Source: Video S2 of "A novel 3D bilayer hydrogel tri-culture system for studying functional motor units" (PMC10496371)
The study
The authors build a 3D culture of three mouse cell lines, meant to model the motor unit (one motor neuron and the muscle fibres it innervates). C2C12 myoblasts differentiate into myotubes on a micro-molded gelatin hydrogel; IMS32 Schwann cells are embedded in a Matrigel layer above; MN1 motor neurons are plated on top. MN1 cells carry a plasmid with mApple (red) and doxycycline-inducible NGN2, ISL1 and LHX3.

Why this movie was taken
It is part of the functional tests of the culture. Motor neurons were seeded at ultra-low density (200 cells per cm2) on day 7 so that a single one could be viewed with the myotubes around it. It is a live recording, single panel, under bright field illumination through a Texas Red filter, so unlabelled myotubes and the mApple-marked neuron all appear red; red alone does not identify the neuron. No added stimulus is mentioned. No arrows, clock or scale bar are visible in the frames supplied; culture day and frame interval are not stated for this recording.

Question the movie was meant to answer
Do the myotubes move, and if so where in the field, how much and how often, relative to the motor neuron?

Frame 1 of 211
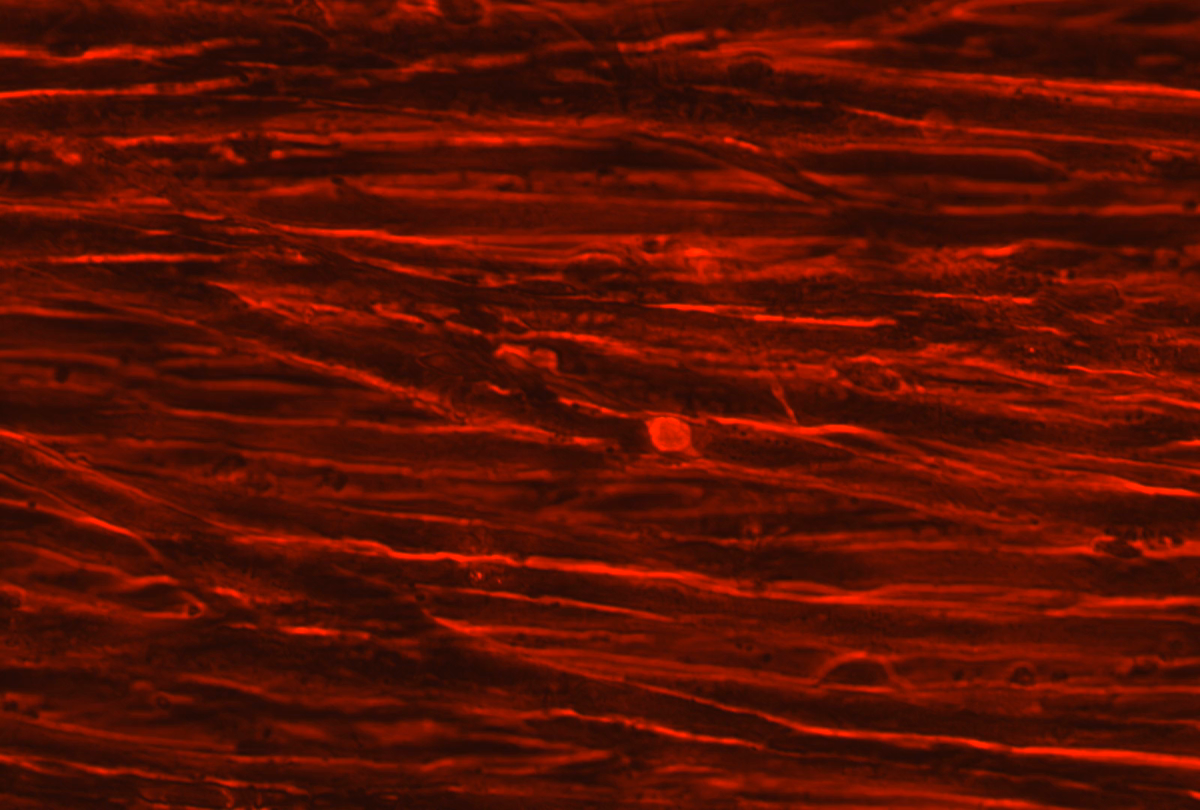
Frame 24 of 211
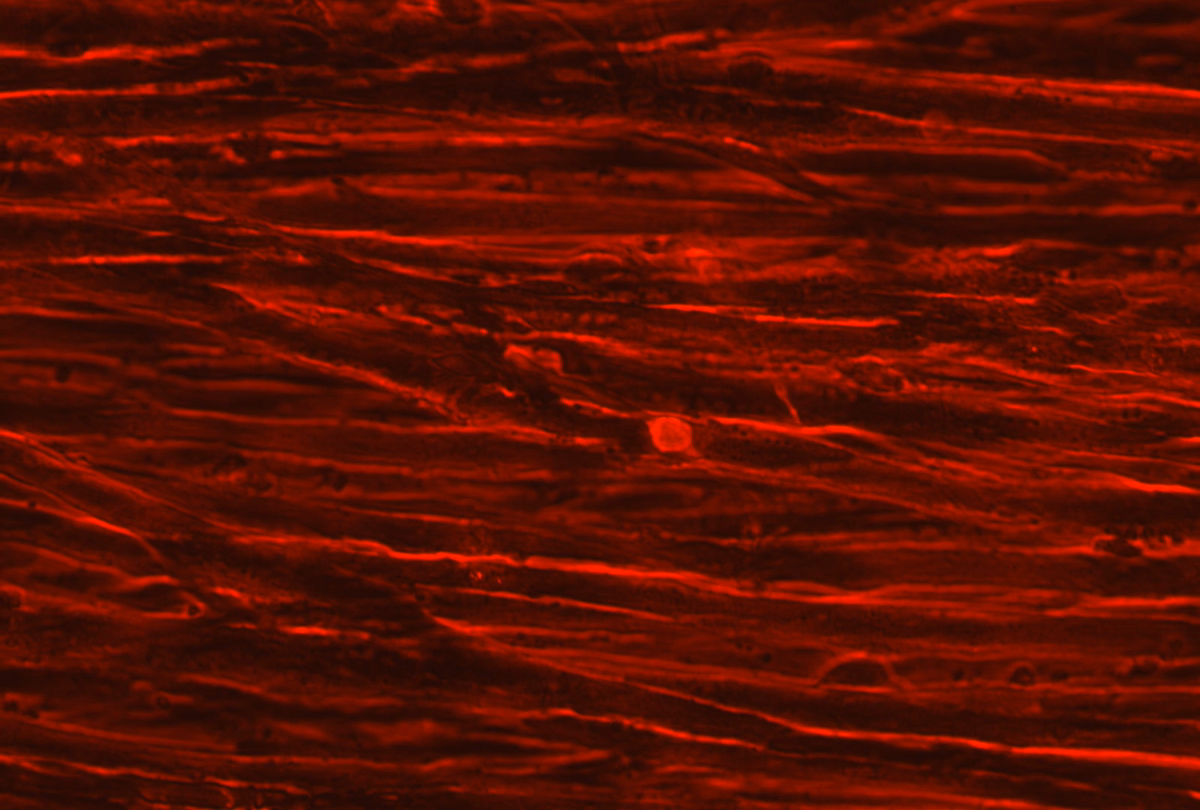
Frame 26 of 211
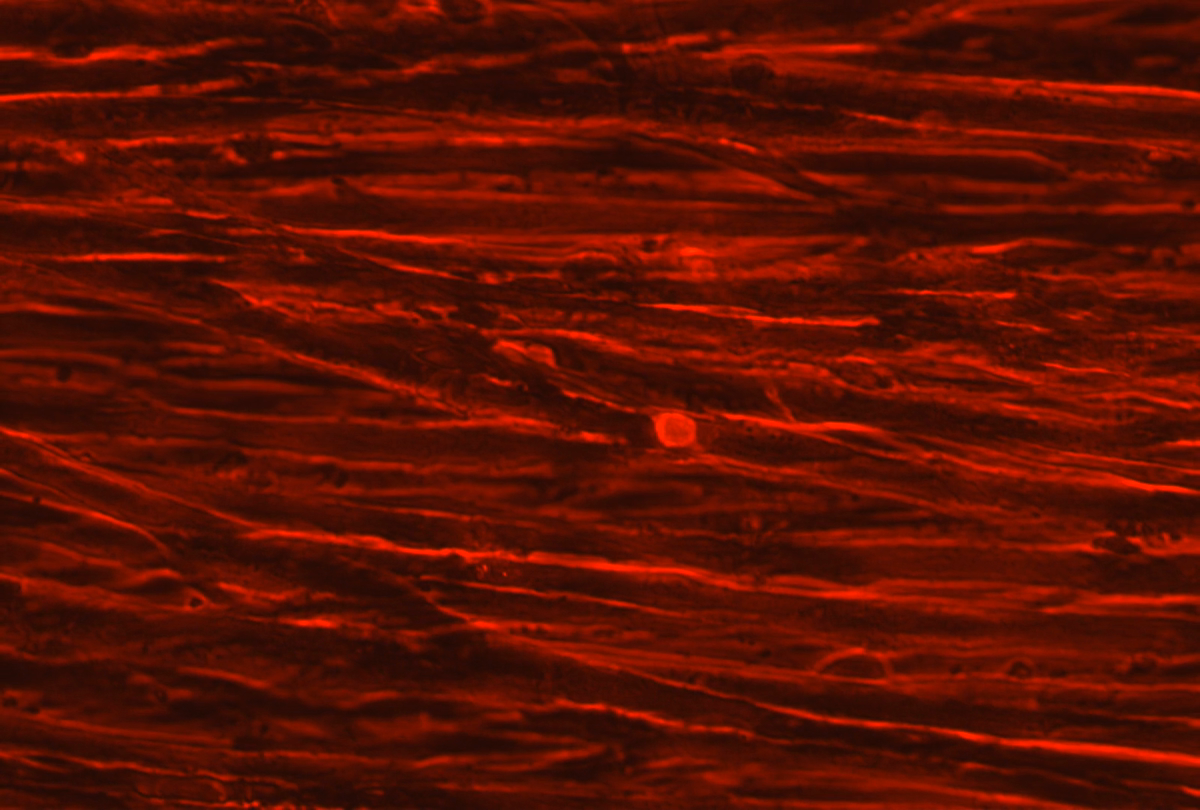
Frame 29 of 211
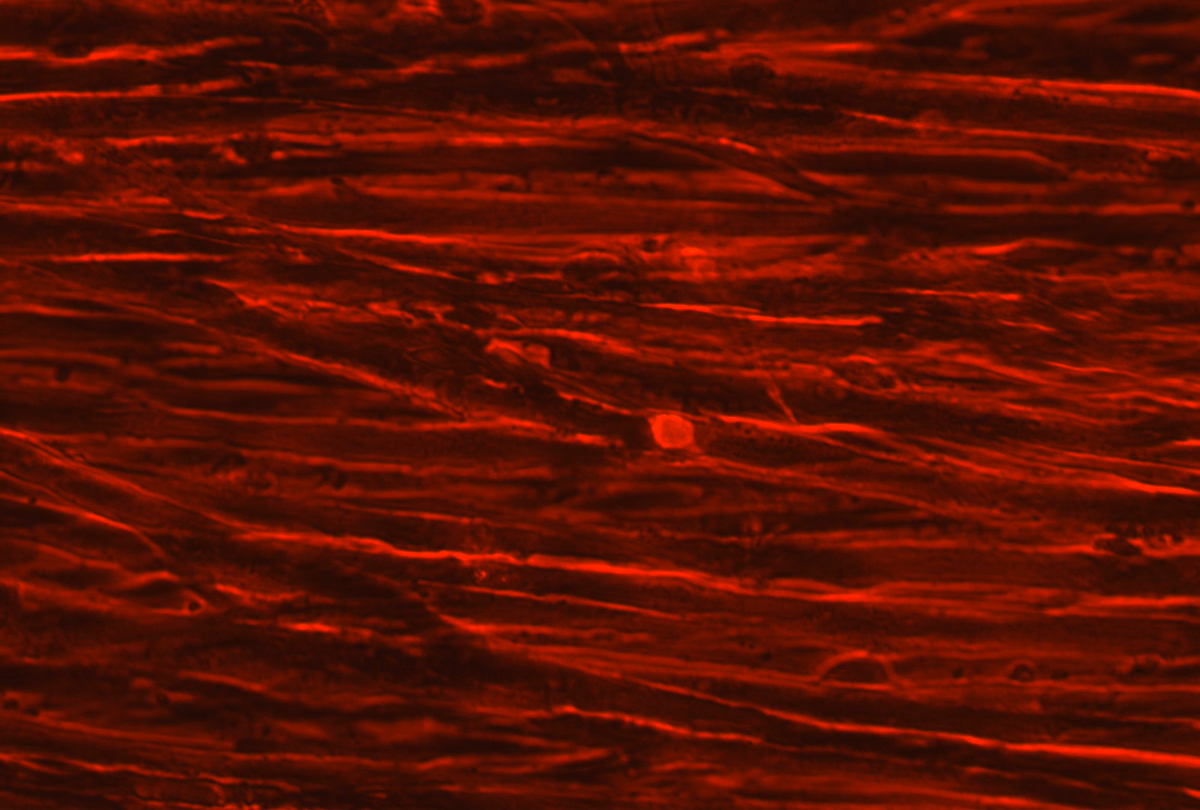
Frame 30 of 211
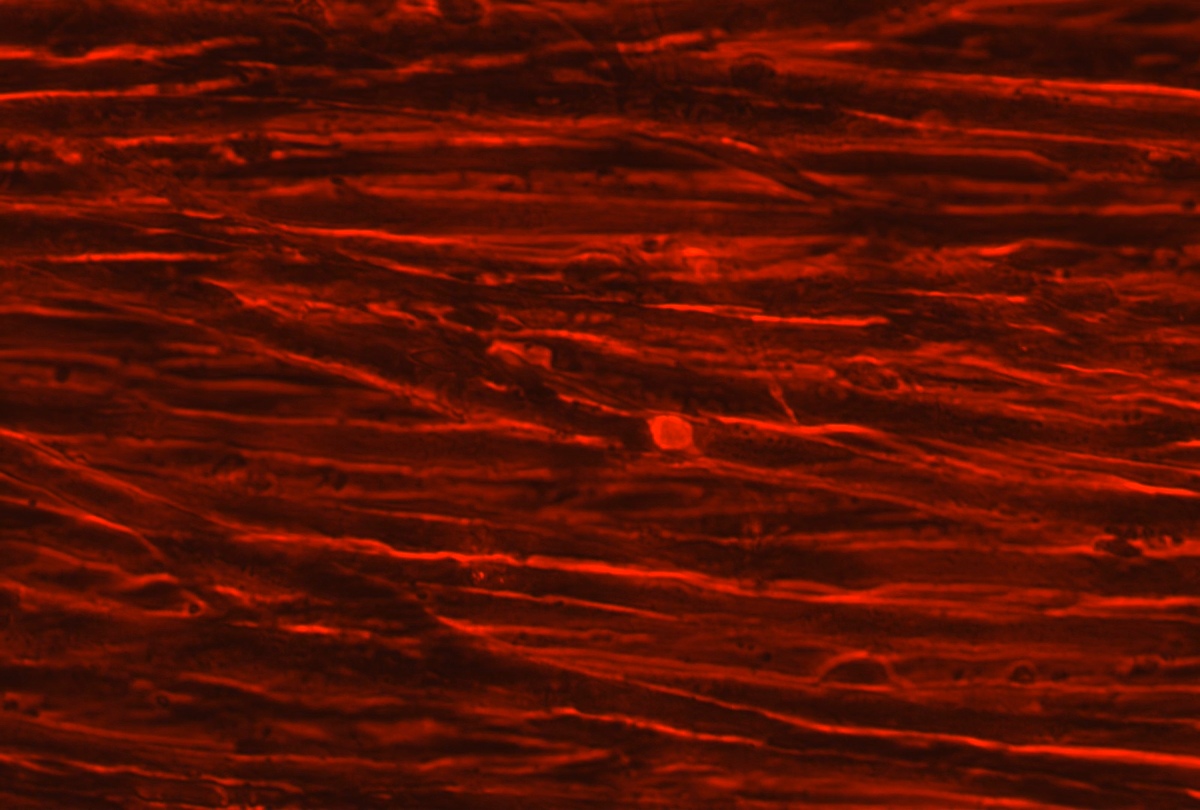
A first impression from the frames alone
The band slows until it matches the lower fibre's period, then holds a constant three-frame lead for four beats before dropping out. Band onsets are 9, 22, 35, 48, 61, 75, about 89, 103, 119, 134 and 150. Lower-fibre pulls are 11, 43, 58, 74, 106, 122, 137 and 153, with those near 27 and 90 hidden by large twitches. Early on, the lower fibre lags each band beat by 2, 5, 8 and 10 frames. It reaches near coincidence at 74/75, then settles at 3 frames for four beats in a row. Drift that decelerates to a fixed phase resembles 1:1 entrainment of two oscillators, not two unrelated clocks. The band's interval lengthened (13 to 15-16) while the lower fibre's stayed near 15-16 or fell by up to one frame. A shared influence such as cooling or phototoxicity would have to act on the two unequally. Weak mechanical, electrical, paracrine or neuronal coupling is possible, and the notes left it as 'coupling or chance'. Four locked beats with one-frame timing error cannot exclude chance convergence.

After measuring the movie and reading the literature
Slowing muscle rhythm briefly matches a neighbour's rhythm
In one movie, a patch of cultured muscle near a motor neuron slows until it keeps pace with a separate fibre for four beats and then stops; most of the slowing must come from the patch itself, and whether the two also nudge each other slightly cannot be told from four beats.

The movie cannot decide between coupling and coincidence, and model tests on its 10 timed band beats disagree. Leave-one-out error (0.34 against 0.51 frame) and BIC favour a small coupling term; AICc favours none; bootstrap p = 0.05 for a case picked by eye. Nobody blocked, paced or cut anything, so the mechanism is untested.

What is seen is as the first reader described. The band above the soma beats at intervals lengthening from 12.9 to 16.2 frames; the fibre near the lower edge runs at about 15.6. For the last four band beats the lower fibre follows by 2.55, 2.79, 3.00 and 2.63 frames. Neither signal leaks into the other, and the band's beats are full size until it goes silent.

The deceleration itself does not need a partner. When one rhythm slows through another's period, relative phase must pause. A smooth slowing with no interaction fits to 0.29 frame and pauses at beat 9.3, inside the plateau. At the first beat the lag was 1.96 frames, near the later value, yet the next interval was 12.87, not 14.8-16.2 (1 early against 3 late intervals). Coupling with fixed natural periods fits badly. Even in the best coupled fit the pull is about a third of a frame per beat, and a separate drift supplies the slowing.

The lower fibre beats on to 197.6. Its three intervals after the band stops average 15.04, against 15.40 in five before (p = 0.34), so losing the band made no detectable difference, though three intervals have little power.

Against the independent reading, the plateau is tighter than free clocks usually give (2-5% of simulations at the measured slowing, about 1-2% or less if its rate varies), late intervals co-vary (n = 3), and early beats under-predict the late slowing. I put independent rhythms at about 75% and weak coupling at about 20%.

Whether the band slowed gradually or stepped at the second large twitch is open. Video S1 shows no phase preference, but coarsely sampled.

The source's Fig. 4c plots the band's beats, so its slowing is visible, but ends before the dropout and omits the lower fibre. That fibre beats at nearly the 'MN-driven' rate, which sits awkwardly with the stated five-fold difference. Nearest opened work is mechanical locking of cardiac spheroids; electrical interconnection of cultured myotubes has been inferred. New here is only one skeletal pair, one four-beat plateau.

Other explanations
1. Weak coupling on top of the band's own slowing (about 20%). For: residual 0.16 against 0.29 frame, leave-one-out 0.34 against 0.51, BIC, bootstrap p = 0.05 uncorrected. Against: AICc; the case was picked by eye; the fitted pull is about 0.02 cycle (0.34 frame) per beat, so the slowing still comes from the separate drift term, and locking would hold only about two beats (inference). No change in the lower fibre on losing the band (3 intervals).

2. Strong entrainment with the lower fibre setting the pace (under 3%). Against: the early same-phase interval (n = 1) and the failed fixed-period fit; the last band interval (16.24) exceeds the concurrent lower one (15.87).

3. Shared cause such as cooling or light (about 2%). Against: band slows while the lower fibre slightly quickens (quadratic terms +0.17, -0.04).

4. Within the independent reading, the band's period stepped at the second large twitch (about half). Kink and quadratic are equal (leave-one-out 0.48 and 0.51). Only 1 of the 2 large twitches during the band's run coincides with a change.

5. Artefact or cross-site leakage (under 1%): excluded by checks.

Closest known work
PMC8313529 (nearest; opened in passages): two cardiac spheroids beat at 0.86 and 1.54 Hz and overtake each other; on compression overtaking stopped at once and they beat synchronously until collapse, with temporary arrests. Same: two beaters, matching rhythm, arrest. Differs: cardiac, coupling imposed, long lock.

PMC5095645 (opened in passages): cultured rat skeletal myotubes gave near-synchronous or propagating spontaneous potentials; authors infer electrical interconnection. Makes coupling plausible; differs in being near-simultaneous, not offset by 2.7 frames (about 0.2 s at the inferred rate).

PMC7599749 (opened in passages): human myotubes with rat spinal explants contract near 1.2 Hz, synchronous by day 7, stopped by ACh-receptor blockers. Similar rate; phase between sites not seen in passages read.

PMC10496371 (source; opened in passages): plots the band only.

PMC8178324, PMC3123623 (not opened; abstract openings): cardiomyocyte synchronisation.

Left as new: only that a second skeletal site in this one movie keeps its own rhythm and is passed in period by the slowing band, with a four-beat phase plateau.

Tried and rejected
Frame-timing jitter as cause of co-varying late intervals: the lower fibre's short-long pair (14.48, 16.08) has no match in the band. Leakage between regions: negligible. Hidden beats under large twitches by two-component fitting: ambiguous, not used. Fixed-period coupling: poor fit from many starts. Lower-fibre interval against the phase of the band beat within it: phase 0.33 gave 14.48 but 0.24 gave 16.08, and late phases 0.80-0.83 gave 15.05-15.87, like 14.7-15.4 with no band beat, so no consistent push on the lower fibre (8 intervals). Video S1 as a repeat: phases scattered, undersampled. The first script failed on a missing module.

